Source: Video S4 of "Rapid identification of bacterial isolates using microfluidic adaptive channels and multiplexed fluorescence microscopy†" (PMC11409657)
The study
The authors build a two-layer PDMS-on-glass chip. Pressure in an upper control layer collapses the ceiling of the flow channel below, and sample pushed in under controlled backpressure lifts it slightly, leaving a shallow gap. The glass is coated with chitosan, a polycation to which bacteria can stick.

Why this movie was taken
To test the device on a small, round species. Paraformaldehyde-fixed S. aureus (diameter about 0.5-1.5 µm) in PBS are infused. Single greyscale widefield fluorescence panel, 100x objective, highly inclined illumination. The signal is probably native autofluorescence (473 nm excitation, 500 ms exposure), which photobleaches under prolonged exposure; a stain is not mentioned for this movie. Described runs last 20 min, but this movie's duration, frame interval, cell density and flow direction are not given. 162 frames; scale bar 10 µm. Channel edges are not labelled.

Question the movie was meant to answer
What happens to S. aureus cells as they are flowed through this part of the channel, and where are they over time?

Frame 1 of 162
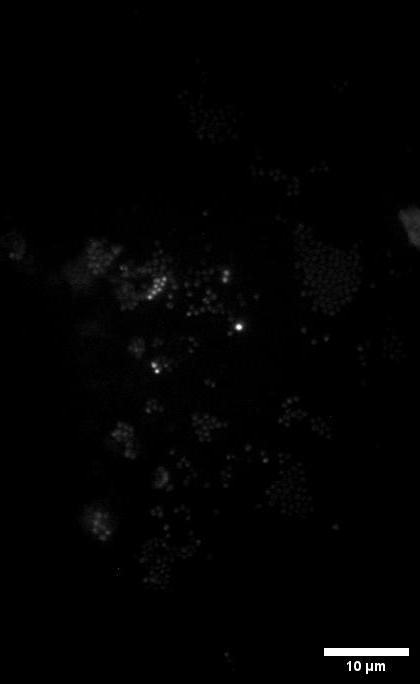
The subject is *Staphylococcus aureus*, a non-motile coccus, here killed and cross-linked by paraformaldehyde, so these cells cannot grow, divide or swim. Any displacement must come from flow, Brownian motion, contact with other cells or movement of the channel ceiling. Living staphylococci divide in successive, differently oriented planes and stay attached, giving grape-like clusters that fixation can preserve. Their wall teichoic acids help make the surface negatively charged, so cells should stick to the chitosan-coated glass, while the shallow gap holds them near it. The experiment asks whether such small spheres are retained, pass through or accumulate.

Cells already occupy this region as singles, small groups and broad patches. In the largest patch, dozens of cocci spaced roughly 0.7-0.8 µm apart, about one small cell diameter, are individually resolved side by side, which fits a single packed layer confined close to the glass. Hazier clumps are probably stacked cells or aggregates partly above the focal plane. A few cells far outshine the rest; if the signal is autofluorescence, they may have more fluorophore or have had less light exposure, perhaps as recent arrivals, though brighter debris is possible. One frame cannot separate adhered cells from trapped or drifting ones.

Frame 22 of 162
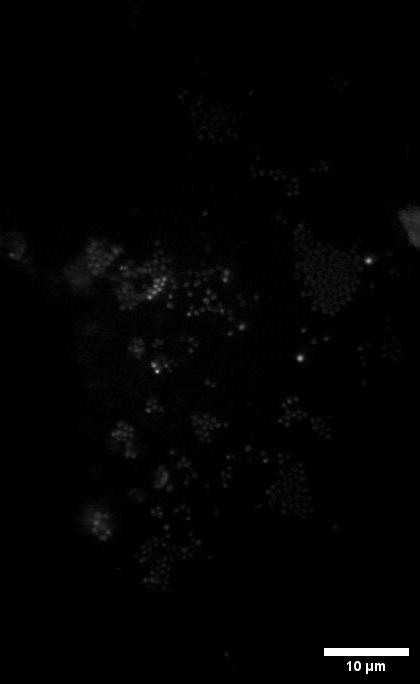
The infused suspension is still delivering *S. aureus*, and this region is retaining some of the arrivals. One bright coccus or unresolved pair reaches open glass at frame 13, is brighter at frame 14, as expected if it arrived partway through an exposure, and then holds its position through frame 22. A second appears beside the largest patch at frames 20-21, too recently to know whether it will stay. A small hazy clump touches the lower groups at frame 18 but is already fading by frame 22, whereas a blurred body seen at frame 8 is gone by frame 9, probably a cell or aggregate passing above the focal plane.

The earlier brightest cell dims sharply within a few frames, and the frame-13 arrival follows the same course, keeping roughly half its signal four frames after its peak. This supports the idea that brightness marks recent arrival, with photobleaching probably dimming cells once they are held in the light; a focus shift could contribute. The first of these cells also creeps about 0.3 µm, most of it in the first ten frames, perhaps rolling until its contact firms up. The established patches keep their arrangement, so they are held there, though chitosan adhesion and ceiling confinement cannot be separated.

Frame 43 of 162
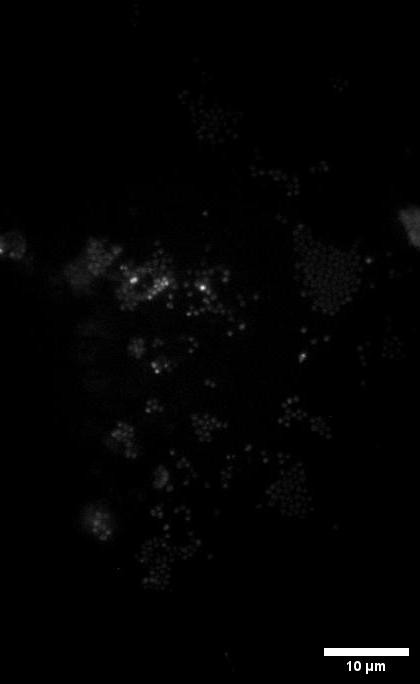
*S. aureus* keeps arriving, and the newcomers now lodge mostly at groups already present. At frame 26 a small bright body joins the edge of a hazy lower clump and dims there. At frames 30-31 two bright cells or tiny clusters appear, one at the end of the bright row and one among the scattered cocci beside it. At frame 37 another reaches the rim of the ring-like patch, and at frames 38-39 one lodges against a hazy clump farther out. The last four are still present at frame 43. Resident cells may narrow the gap or block rolling, but so few events cannot exclude chance or a locally shallow ceiling.

The rim arrival jumps about 1.8 µm into the patch at frame 40 and now looks like a pair, so first contact is still loose. The frame-13 arrival turns double in one step at frame 31, shifting about 0.4 µm while its total signal hardly changes. A fresh neighbour would have added light and fixed cells cannot divide, so a pair that had been standing on end probably tipped over. The coccus beside the largest patch has stayed and dimmed, consistent with bleaching after capture. The faint hazy clump from frame 18 has faded from view, so it either bleached or left.

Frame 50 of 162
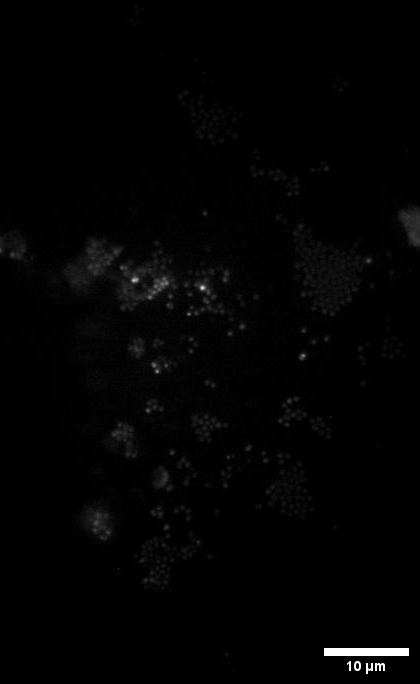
This is a holding phase: the flow adds no clear new *S. aureus*, and the recently captured cocci keep their places. The pair that slid into the ring-like patch at frame 40 now shifts by no more than about 0.1-0.2 µm, and the bright cell among the scattered cocci beside it does not move, so both arrivals have settled. Their contacts have probably firmed up, through chitosan, neighbouring cells or the ceiling. The patches keep the same arrangement, arguing against a large change in gap height here.

The recent arrival against the far hazy clump also stays. Its signal falls smoothly, frame by frame, at one fixed spot, along nearly the same decline as arrivals held elsewhere, and a dim coccus is still there at frame 50. Detachment should instead end the signal in a single step, so bleaching of a retained cell is the better reading, though a slow focus change could add to it. The frame-13 arrival keeps its double form throughout; its fainter lobe swings slightly around frames 43-45, as if one cell of the pair were less firmly held.

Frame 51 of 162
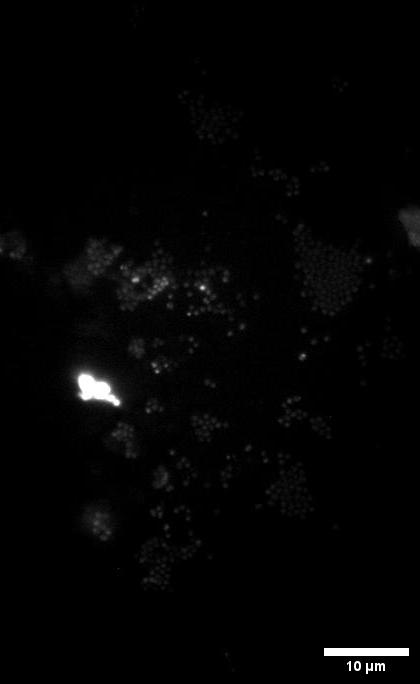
The flow has now delivered a whole aggregate, probably *S. aureus* cocci that were already clumped upstream, since fixed cells could not have grown it here. Between consecutive frames, a lobed body about 6 µm long appears where at most a faint haze lay before, among the small lower groups. Rounded lobes and a narrow tail ending in a coccus-sized bead suggest several joined cells, but saturation hides individual cells and bright debris remains possible.

Its intensity far exceeds that of the residents, as expected if many unbleached cells have just entered the light, possibly stacked. Its fairly sharp outline suggests that it slowed or paused during the exposure, though one frame cannot show capture. The nearby groups and the single-layer patches keep their positions, so its entry neither sweeps them away nor visibly rearranges them. It also stopped apart from the main patches, so arrivals do not need a large resident patch to slow them.

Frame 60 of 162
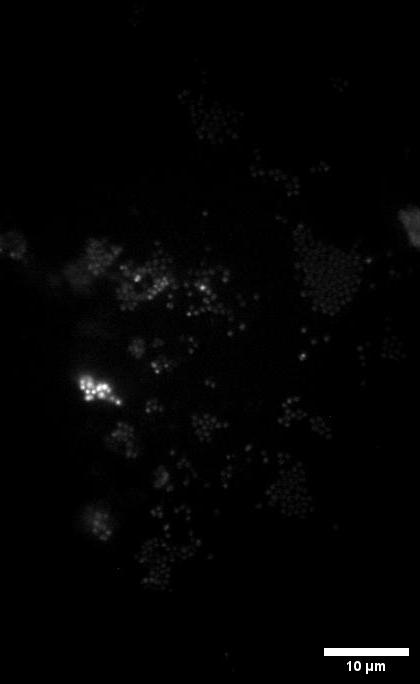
The aggregate has been captured, and it is now clearly a cluster of *S. aureus*. From frame 51 to 60 it keeps its position and orientation, without the creep or rocking of some earlier single arrivals, probably because several cells touch the chitosan or are wedged under the ceiling at once.

As its signal falls, the lobes resolve into roughly a dozen coccus-sized spheres plus the trailing bead, which makes debris unlikely. The apparent shrinkage is loss of saturation, since the cells' layout and the tail persist, so there is no sign of cells being shed. The drop is steepest by frame 53 and then slows, while the residents, already dim, change little. That difference favours photobleaching of freshly exposed cells over a field-wide focus shift, although settling of the cluster could add to it. Haze around its upper end suggests some cells still sit above the focal plane.

No other arrival clearly lodges, and the established patches keep their arrangement. Only the pair that had slid into the ring-like patch reorients, turning and shifting about 0.2-0.3 µm at frames 51-52, just after the cluster landed several micrometres away. A brief change in local flow could have turned it, but one coincidence cannot show that.

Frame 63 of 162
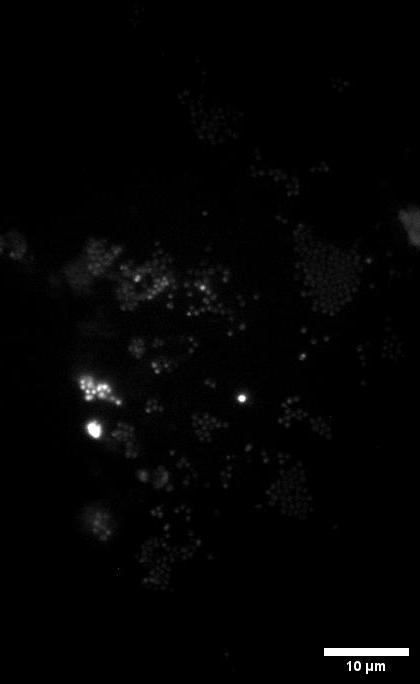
Flow is delivering fresh *S. aureus* again after the quiet stretch, in several forms at nearly the same time. A single coccus appears on open glass at frame 62 and is at the same spot but brighter in frame 63. Bleaching alone could only dim it, so it probably either arrived partway through the frame-62 exposure or settled toward the glass into sharper focus. Holding still for two frames suggests early capture, well away from large patches.

At frame 63 a compact, saturated body about 2 µm across appears below the captured cluster, beside a hazy resident clump. It is probably a few joined, unbleached cells, but its cells are not resolved and its retention is untested. A fainter, blurred body also appears beside another lower clump, perhaps a cell or aggregate above the focal plane.

The earlier cluster keeps its layout and the patches stay put, so these arrivals dislodge nothing visibly. Their near-coincidence may reflect a pulse of cells or a brief gap change, but could be chance.

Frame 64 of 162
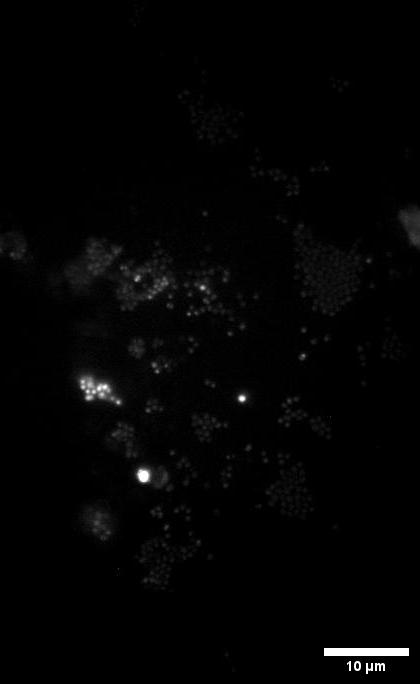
The compact body of joined *S. aureus* that appeared in frame 63 was not captured at its first stop. Its site is empty in frame 64, and a similarly saturated body about 2 µm across now sits roughly 8 µm away, against another hazy resident clump. The likeliest reading is a stop-and-go hop: a weak first contact gave way under flow, and the body lodged again where neighbours or a locally shallow gap slowed it.

The faint body seen in frame 63 lay at exactly this new site, so, correcting my earlier reading, it was probably the same aggregate, arriving late in that exposure, rather than a second one. Two separate bodies, one leaving and one settling into focus, remain possible.

The clump at the vacated site stays in place, so departure did not pull residents loose. The single coccus on open glass holds for a third frame and dims slightly, consistent with capture and bleaching, while the multi-cell cluster remains anchored.

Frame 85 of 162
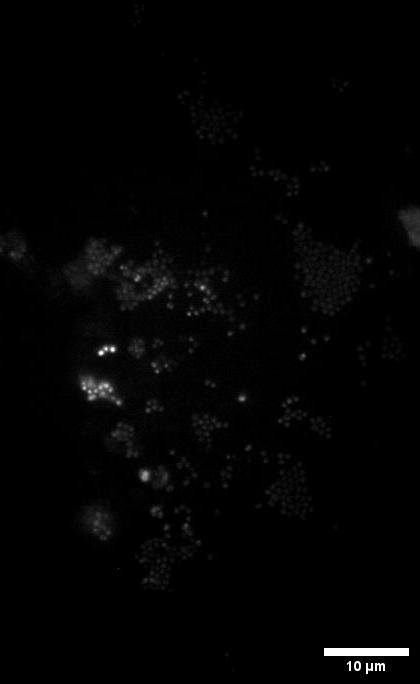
The flow keeps adding *S. aureus*, and this region holds most arrivals while at least one only pauses. The body that hopped in frame 64 has stayed at its second stop, so that contact held. As it dims, it shrinks to a slightly elongated core, probably a few cocci, but they are still not clearly resolved. The lone coccus on open glass also holds and fades, extending the pattern of bleaching after capture.

At frame 71 a small clump joins a lower group, and it remains. At frame 75 a row of three cocci appears above the captured cluster, dim but sharply resolved, and in frame 76 it is much brighter. A mid-exposure arrival would explain this better than gradual focusing. The three keep their geometry through frame 85, so they probably arrived already joined, remnants of divisions before fixation.

A bright coccus stops at the ring-like patch by frame 79 and dims only a little to frame 81. In frame 82 it is gone in one step, too abrupt for bleaching, so it was probably carried off. A small cluster that touches a lower group at frame 80 behaves differently: it fades quickly but smoothly at a fixed site and leaves a weak signal at frame 85, which fits fast bleaching, perhaps with partial loss, rather than departure. Touching residents therefore does not ensure capture.

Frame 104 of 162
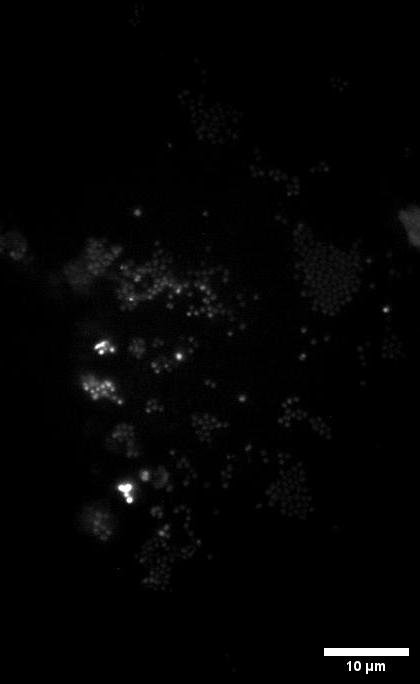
The flow delivers *S. aureus* one or two at a time, then in a burst. One bright coccus reaches the ring-like patch at frame 89, on the very spot its visitor vacated at frame 82, and another joins the neighbouring scattered cells at frame 90. Both dim smoothly without moving, so they are probably bleaching captives, and the reused spot may be a favourable local trap. From frame 87 to 89 the cluster captured at frame 51 shifts by about 0.2 µm and then holds again, so even multi-cell contacts can give slightly.

At frame 97 a coccus or pair lodges on open glass beside the largest patch; it slides about 0.5 µm by frame 99, then holds and dims, consistent with capture. A bright cell joins a lower group at frame 100 and stays.

The burst starts at frame 102. A coccus reaches the scattered cells, another touches a small group, and fresh signal joins the row of three as a short streak that peaks at frame 103. A saturated cluster of at least four cocci lands below the body that hopped earlier at frame 103 and keeps its place in frame 104, when a few faint spots also appear. Such timing fits a pulse of suspension or brief gap change. Established patches keep their arrangement, so arrivals have not visibly displaced residents.

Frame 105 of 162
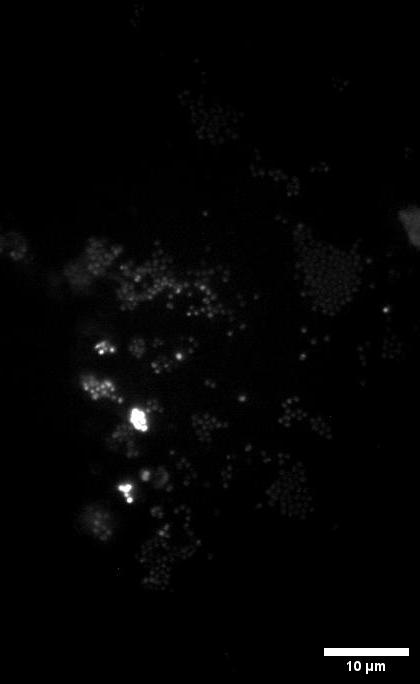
The flow has delivered another whole aggregate of *S. aureus* while most of the burst from frames 102-104 holds. Between consecutive frames, a saturated body about 3 µm long appears between the captured cluster and the hazy clump below it, beside a small resident group. Its scalloped edge, with coccus-sized bumps, suggests several tightly joined, unbleached cells that clumped before entering. It may have been slowed by its neighbours, but one frame cannot show capture.

The cluster that landed at frame 103 keeps its place and shape, and the coccus at the small group also stays, both consistent with early capture. The streak in the row of three persists in place but dims, so joined cells now fit better than motion blur. In contrast, the faint spots on open glass at frame 104 vanish, and a bright spot in the ring-like patch loses most of its extra light at once; these were probably carried off.

The small resident group is undisturbed, and the hazy clump keeps its place, although the aggregate's glare now covers its near corner. Only the trailing bead of the captured cluster shifts, by roughly 0.2 µm, as the aggregate arrives nearby. Contact or the flow around the newcomer probably moved this loosely held end cell.

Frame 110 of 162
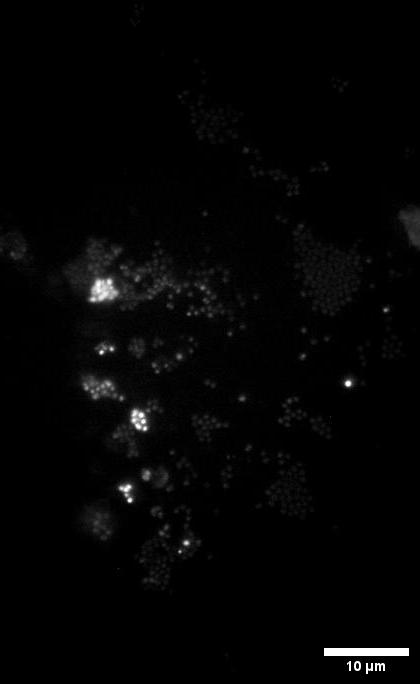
The region has captured the frame-105 aggregate, and the flow has brought another. The first keeps its place and outline, and as it dims it resolves into roughly eight or nine tightly packed cocci, confirming a preformed *S. aureus* cluster that is bleaching rather than shedding cells. The hazy clump beside it and the cluster that landed at frame 103 also hold, while the trailing bead of the older captured cluster settles into its slightly shifted place.

Single cells lodge meanwhile: one in a lower group from frame 107, and one on open glass below the largest patch, brighter at frame 109 than 108, as a mid-exposure arrival would be. A fainter coccus stops near the uppermost patch at frame 108 and fades in place.

At frame 110 a bright cluster over 3 µm wide, with coccus-sized bumps, appears where a hazy clump meets the ring-like patch. The adjoining patch edge looks smeared, so residents there were possibly shifted, or the cluster slid past during the exposure. Its retention is untested; other patches keep their arrangement.

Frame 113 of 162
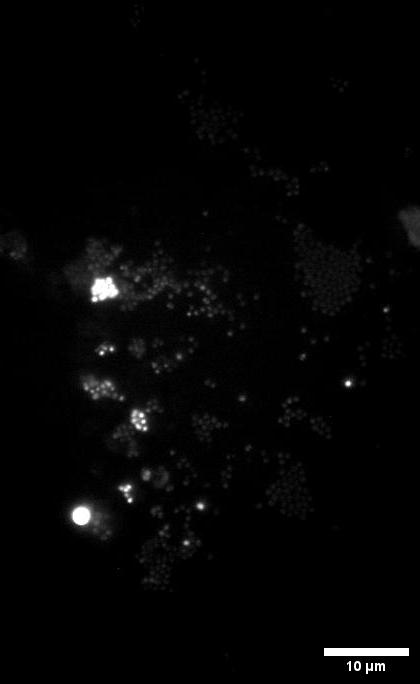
The chamber has held the frame-110 aggregate of *S. aureus* for these three frames, and the flow has brought a further dense body. The aggregate beside the ring-like patch keeps its place and bumpy outline. It is far brighter at frame 111 than at 110, then its edge cocci re-emerge as it dims, so it probably arrived partway through the frame-110 exposure and is now bleaching. The neighbouring patch keeps its overall arrangement, so lasting displacement of its residents now seems unlikely.

A coccus on open glass among the lower groups is faint at frame 111, bright at 112 and slightly dimmer at 113, again fitting late arrival and early capture. A small bright speck in the lowest group is gone by frame 111, probably carried off.

At frame 112 a smooth, saturated body meets the hazy lowest clump, widening from just under to just over 2 µm by frame 113. Fixed cells cannot grow, so it probably stopped mid-exposure or shifted focus. Without visible cocci, a compact cluster and bright debris both remain possible.

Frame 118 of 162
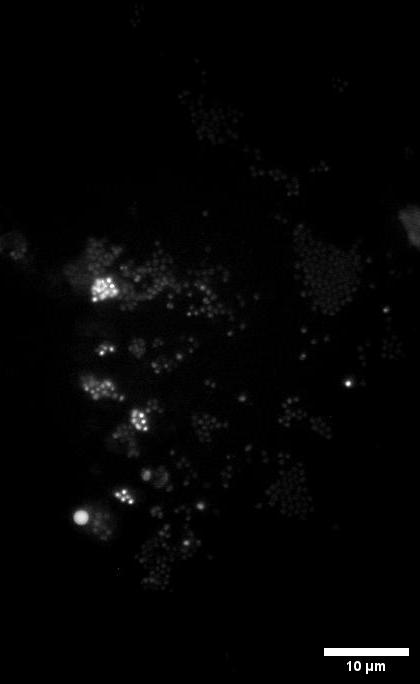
The flow adds no clear newcomer, and the most active *S. aureus* is a cluster already captured. The cluster that landed at frame 103 pivots in two steps: after hardly moving through frame 114, its upper cells close up and tilt at frame 115, pause, then swing by more than a micrometre at frame 118, while its lower end coccus stays almost in place. About five or six spheres now show, probably because the rotation exposes cells that were stacked. A firm contact at that end coccus, with looser contacts elsewhere, would let flow or Brownian motion turn the cluster without detaching it.

The aggregate beside the ring-like patch stays fixed and, as it bleaches, resolves into about a dozen cocci.

The smooth body at the lowest clump settles after creeping about 0.2 µm and then stays. By frame 118 it falls below saturation yet remains an even disc about 1.7 µm wide, without visible cocci. This weakens the cluster reading and favours a non-bacterial particle, although unresolved cells out of focus remain possible.

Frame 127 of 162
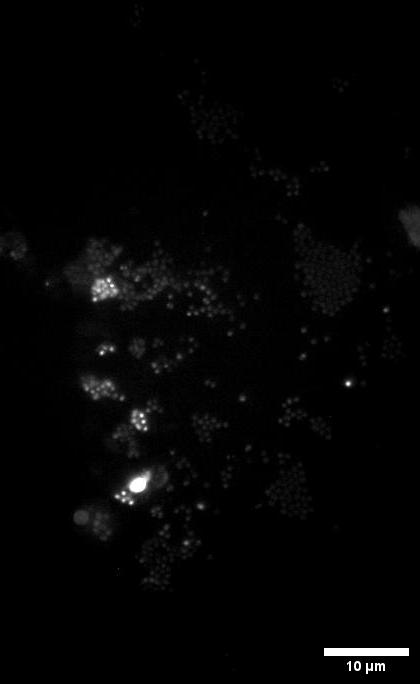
The flow brings few newcomers until the end of this interval, when a dense body lodges between the pivoted cluster and the body that hopped at frame 64. The pivoted *S. aureus* cluster keeps its new orientation through frame 127, so its contacts have probably firmed up.

A bright spot, probably a coccus or pair, stops on open glass between the far hazy clump and the frame-110 aggregate at frames 120-121. It dims smoothly and is faint by frame 127 but still at the same site, fitting capture and bleaching better than departure, although partial loss is possible.

The smooth disc fades steeply to about frame 121 yet keeps its width and never resolves into cocci. The frame-110 aggregate, which entered the light only two frames earlier, fades much more slowly and shows its cells, so the difference is not simply one of exposure. Together with the even disc shape this further favours a non-bacterial particle, although some small coccus arrivals also fade fast.

Absent at frame 125, the new dense body first shows at frame 126 as a core just over 1 µm long, then becomes a broad saturated body about 2 µm across in frame 127, as expected if it arrived late in the earlier exposure. The hopped body was still distinct beside it in frame 126, so the dimmer tail in frame 127 is probably that resident seen through the glare. The newcomer's identity is untested.

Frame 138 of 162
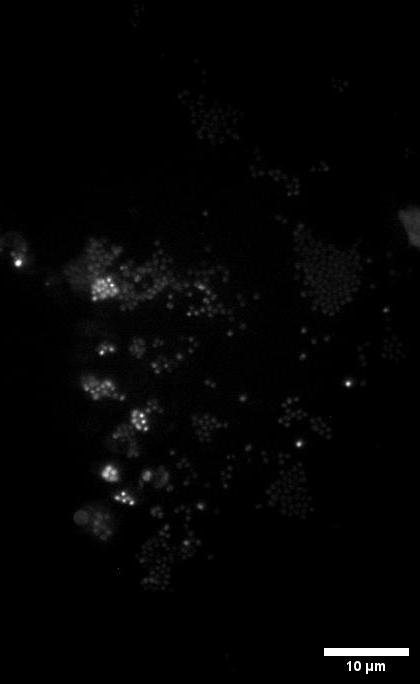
The flow resumes delivering *S. aureus*, but the dense body that lodged at frames 126-127 leaves little behind. Its signal collapses smoothly in place, to a core about 1 µm wide by frame 129 and a faint smear by about frame 133, without resolving into cocci. Older clusters nearby barely dim, but they have already bleached; the small cluster that touched a lower group at frame 80 faded almost as fast. Fast bleaching in place therefore fits, and so would a rapidly bleaching non-bacterial particle or stepwise loss of material. The body that hopped at frame 64 is unaffected beside its hazy clump.

At frames 129-130 a blurred bright body joins the upper corner of the frame-110 aggregate, then dims to near the earlier level by about frame 136, probably cells held slightly above the focal plane. At frames 130-131 a bright coccus lodges on open glass near a lower single-layer patch and holds through frame 138 while dimming, which fits capture and bleaching. A bright coccus or pair meets the far hazy clump at frame 137 and is brighter at 138, so it has held for at least one frame. At frame 138 a knobbly cluster of perhaps four or five cocci appears near the pivoted cluster; its retention is untested. Established clusters and patches hold their arrangement.

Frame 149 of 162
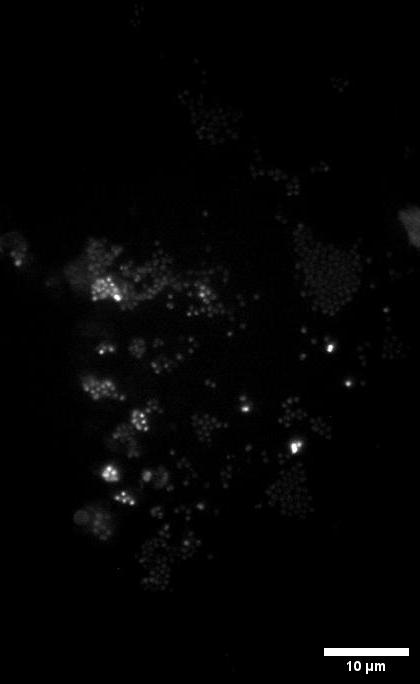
The flow delivers *S. aureus* in quick succession, and this region keeps nearly every clear arrival. At frame 140 a saturated body lodges at the coccus captured by frame 131, is brightest at frame 141, then dims into about three joined cocci by frame 149. Late arrival in the exposure or further cells joining could explain the one-frame rise, and the original coccus is probably among the spheres.

A probable pair stops below the largest patch at frame 140, another coccus or pair beside a lone resident at frames 141-142, and one at the edge of the frame-110 aggregate at frame 143. All three stay and slowly dim. A spot that brightens among the scattered cocci at frames 143-144 also stays and dims, whereas a fainter one near the same group at frames 138-140 is gone by frame 141. Most contacts involve residents, sometimes just one cell, so even a single captured coccus may snag the next, though chance remains possible.

The frame-138 cluster also holds, brightest at frame 139 before resolving into about five cocci. The coccus at the far clump dims in place, consistent with bleaching.

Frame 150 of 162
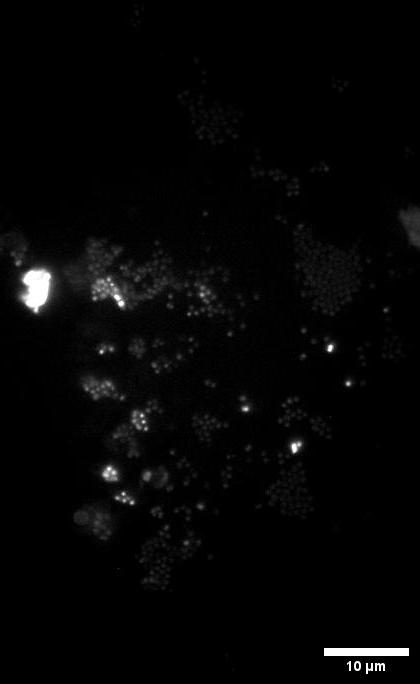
The flow has delivered another preformed aggregate, probably *S. aureus* and among the largest so far. Between consecutive frames, a saturated body about 5 µm long and 3.5 µm wide appears between the far hazy clump and the frame-110 aggregate. The glass there was almost empty: only the faded coccus or pair that stopped at frame 121 was still faintly visible, and the body's edge now covers it. That captive may have helped to stop the aggregate, but one case cannot separate snagging from chance. A bumpy edge and coccus-sized bead at one end suggest many joined, perhaps stacked, unbleached cells. Its sharp outline fits slowing or stopping during the exposure, but retention is untested.

The frame-110 aggregate keeps its place, yet a second bright coccus now lies about 1 µm beyond the one captured by frame 143. It probably just joined, although the earlier spot looked elongated, so a loosely held pair may have swung apart; division is excluded.

The out-of-focus clumps and the focused patches keep both their places and their brightness, apart from the newcomer's own glow, so its entry came without any visible field-wide change in focus or gap height.

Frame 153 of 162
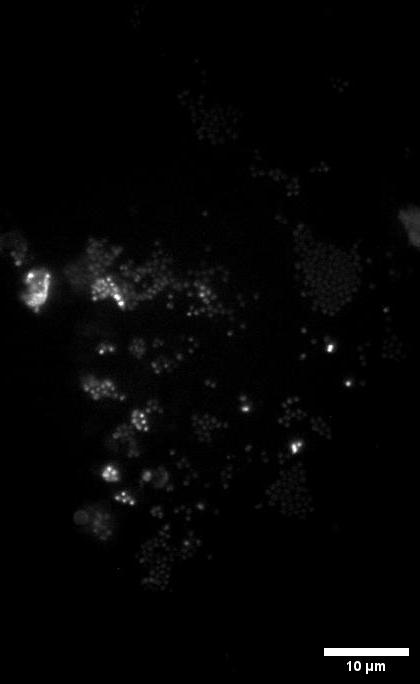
The region has captured the large frame-150 body: its outline, orientation and end bead stay in place through frame 153 with no visible creep, so contact was firm almost at once.

Its signal drops quickly while nearby *S. aureus* barely dim, which fits bleaching of freshly exposed material rather than a field-wide focus change. The interior falls below saturation first, leaving a brighter rim, and only a few coccus-sized spots stand out at the corners and inside. A tall pile of cells should be brightest in the middle, so my suggestion of many stacked cocci is weakened. A fragment of non-bacterial material carrying some cocci, or cells embedded in fixed matrix, is possible, though out-of-focus cocci could also blur together.

No newcomer clearly lodges. The two bright cocci at the edge of the frame-110 aggregate keep their spacing, so the second is now held too, and the established patches are undisturbed.

